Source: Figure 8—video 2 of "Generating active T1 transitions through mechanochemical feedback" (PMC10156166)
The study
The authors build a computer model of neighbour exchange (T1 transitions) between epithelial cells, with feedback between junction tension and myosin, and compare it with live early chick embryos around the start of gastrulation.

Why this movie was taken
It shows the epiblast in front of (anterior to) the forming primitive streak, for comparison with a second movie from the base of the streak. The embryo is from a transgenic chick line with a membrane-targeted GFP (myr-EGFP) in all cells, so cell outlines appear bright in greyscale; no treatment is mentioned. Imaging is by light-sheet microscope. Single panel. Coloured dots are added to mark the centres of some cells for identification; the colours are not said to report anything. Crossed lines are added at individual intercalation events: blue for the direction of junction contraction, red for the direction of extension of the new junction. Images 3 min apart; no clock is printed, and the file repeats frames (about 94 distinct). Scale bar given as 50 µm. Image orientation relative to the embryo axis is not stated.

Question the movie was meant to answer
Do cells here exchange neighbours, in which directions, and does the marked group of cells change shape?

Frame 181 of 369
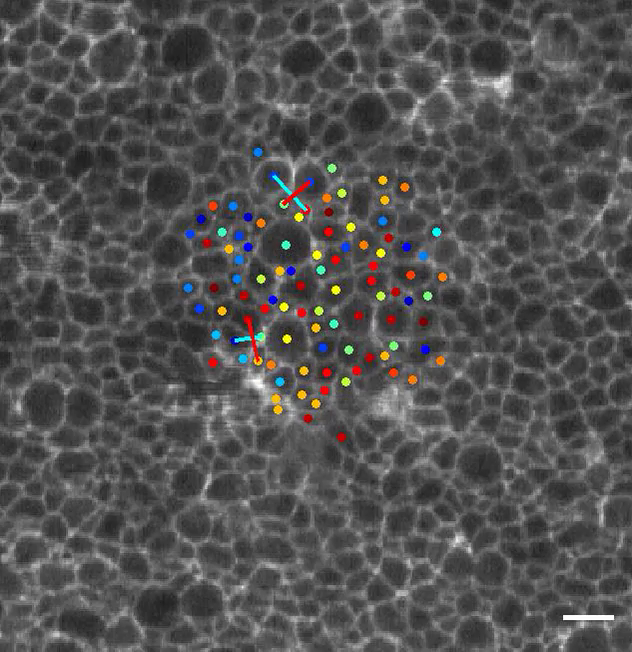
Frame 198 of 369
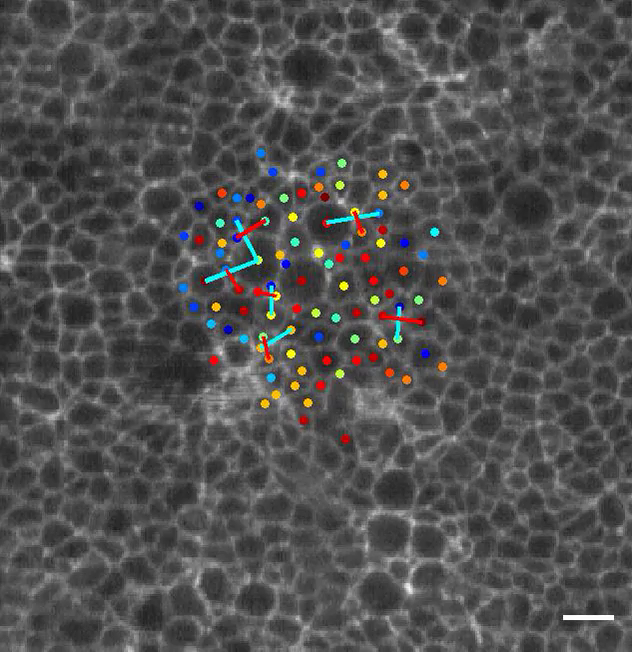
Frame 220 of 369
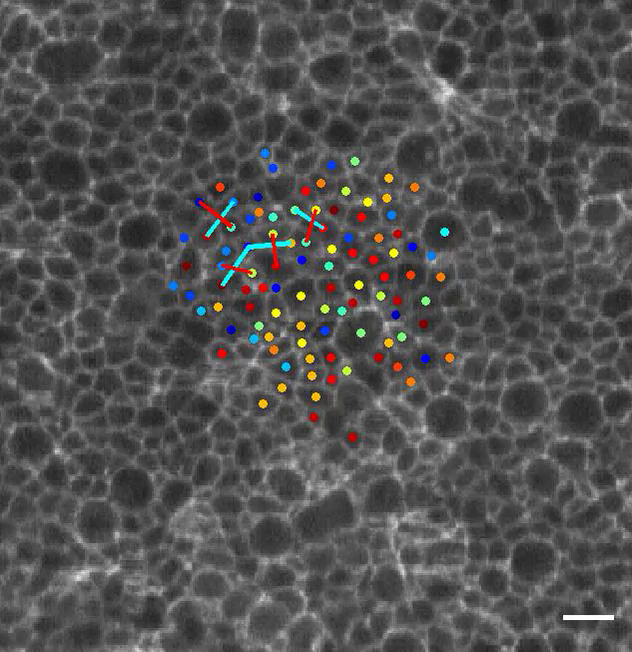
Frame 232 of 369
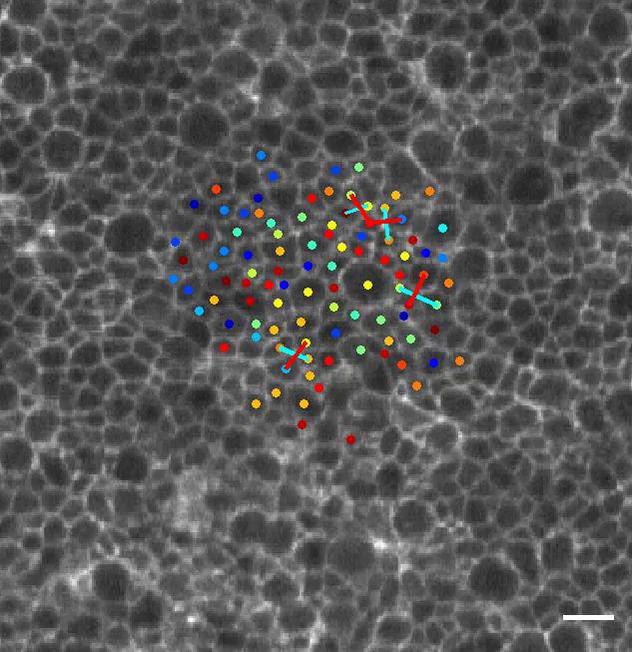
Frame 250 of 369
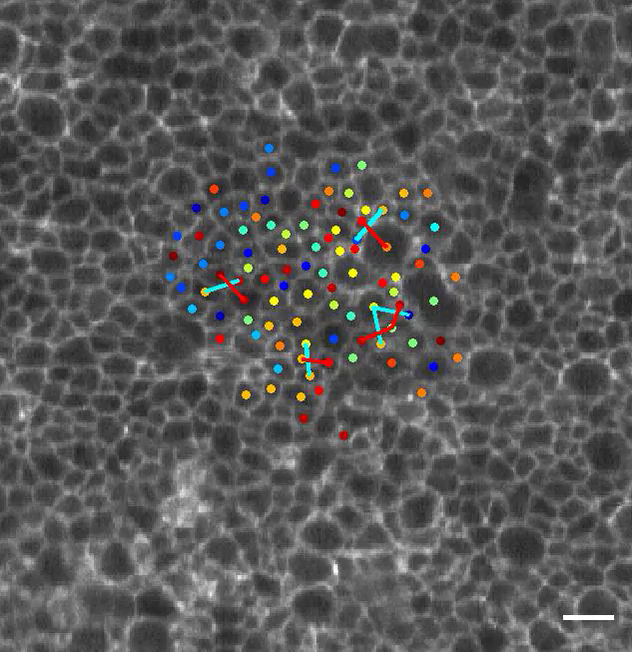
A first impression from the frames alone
The group converges and extends with the surrounding field although its marked T1s have almost no common direction. Seen: the group goes from about round (frame 181) to about 1.2 times as long as wide (frame 232) and nearly 1.5 times (frame 365). Its core deforms like its rim, and the surrounding epiblast deforms along the same axes. Pooled contraction axes are nearly random, and near frame 232 most T1s contracted along the axis that was lengthening. Inference: the region ahead of the streak may be stretched passively by forces made elsewhere, with cell-shape change or oriented division carrying the strain. If so, change of shape alone does not distinguish this region from the streak base; the T1 alignment does.

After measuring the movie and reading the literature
Tissue called undeformed stretches ahead of primitive streak
In the one chick embryo movie of tissue ahead of the forming primitive streak, a patch that the paper describes as not deforming lengthens along one axis with the tissue around it, although its 185 marked neighbour exchanges are almost randomly oriented and account for an uncertain part of the lengthening.

While the primitive streak forms at the back of the chick embryo, the epiblast ahead of it must make room. The source paper uses one patch of that tissue as its quiet comparison: random neighbour exchanges and 'absence of tissue deformation'. What drives the tissue cannot be tested here; no forces, cuts or second anterior embryo are available.

The patch does deform. Its aspect ratio goes from 1.05 to 1.45, finally along the horizontal. Cell-to-cell motion, insensitive to dots being added or lost, gives a shear of 0.23, and an independent image correlation gives 0.26. The streak-base movie gives 0.23 too. One subset of 31 surviving tracks does not show the elongation. The surroundings stretch along the same axis with little area change, but from the first frame, while the group lagged until about frame 181, and the two are only weakly coupled in time. The core pauses after frame 232, so 'core deforms like rim' is not established.

The exchanges look disordered. Of 185 events, 104 form junctions within 45 degrees of the stretch and 88 contract within 45 degrees of it, where chance is about 92. Angles of new junctions are weakly biased (p=0.011), contraction angles are not. Blue links do join approaching cells and red links parting ones.

Weak bias is not zero contribution. Summed as strain, the exchanges give 0.09-0.12 of 0.23, with an interval that barely excludes zero. Against this, in the half the first reader flagged they give 0.046+-0.040 of 0.176, which is compatible with none. At the streak base the same sum returns 0.17-0.25 of 0.23, so the method works but is rough. Near frame 232, 19 of 32 exchanges contracted along the lengthening axis, as chance could give.

Lasting cell elongation carries little: link texture changes by 0.02, and outlines in the surround keep no matching anisotropy apart from a transient dip. This also speaks against tilt or curvature. Divisions lean along the axis without significance. Divisions, unmarked exchanges or turnover may supply the rest.

My inference is a fluid-like tissue yielding to flow organised elsewhere. The paper's own supplements plot growing strain and a faintly biased T1 rose, at odds with its text. A review from the same group already says anterior cells rearrange randomly yet must accommodate the streak. Only the measured shear and the rough budget from one patch are added. The most relevant primary paper could not be opened.

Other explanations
1) Oriented division carries a large part. 28-34 candidate divisions, cos2theta 0.20+-0.13, p=0.10-0.22; detection is by dot colour and distance, its division strain was not computed. About 20%.
2) Unmarked exchanges, ingression and turnover carry the rest. The crosses are not a verified census and the dots number 68, 100, then 86. Not excluded; compatible with the best explanation.
3) T1s truly isotropic, strain carried otherwise. The whole-movie CI barely excludes zero and the second half does not exclude it. About 30%, overlapping with 1 and 2.
4) Cell-shape change carries the strain. Disfavoured by; about 5%.
5) Viewing angle, curvature or tracking artefact. Disfavoured by near-constant area, agreement of two trackers and lack of matching lasting outline anisotropy; about 5%. No 3D data to test directly.

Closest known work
Nearest: PMC7511600 (opened; review, same group): anterior epiblast cells 'initially rearrange in random directions, but ultimately they need to contribute to the tissue macroscopic flows', giving way to the extending streak. Same idea. Left as new: only the measured shear of this patch and a rough T1 budget with its error. PMC10699781 (opened): strain-rate eigenvectors as a proxy for intercalation; no direct T1 count in the passages read. PMC11424473 (opened): quail margin contracts posteriorly and stretches passively anteriorly; no T1s in the passages read. PMC7033729 (opened): junction tension differs between posterior and central epiblast. PMC11087055: seen in search only, not opened. Rozbicki 2015 (PMC4886837) was requested but is not in the open collection; Firmino 2016 and Saadaoui 2020 were not found. These may already contain the result.

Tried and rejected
Swapped line meaning: rejected. Dot turnover as the cause of elongation: rejected by motion-based shear. Viewing angle: disfavoured. Whole-sequence affine fit: 13 surviving tracks, residual 27 px, not relied on. Persistent-track aspect ratios disagree (n=31: 1.31 to 1.21; n=53: 1.19 to 1.32), so the first goes against the elongation; both depend on which few tracks survive and the bootstrap shear is preferred. Time coupling of group and surround: weak, not claimed. A check failed on a code error and was rerun as a check. Many windows were examined without correction. Missing tests: full segmentation, census of unmarked exchanges, division strain, tissue cutting, further anterior embryos.

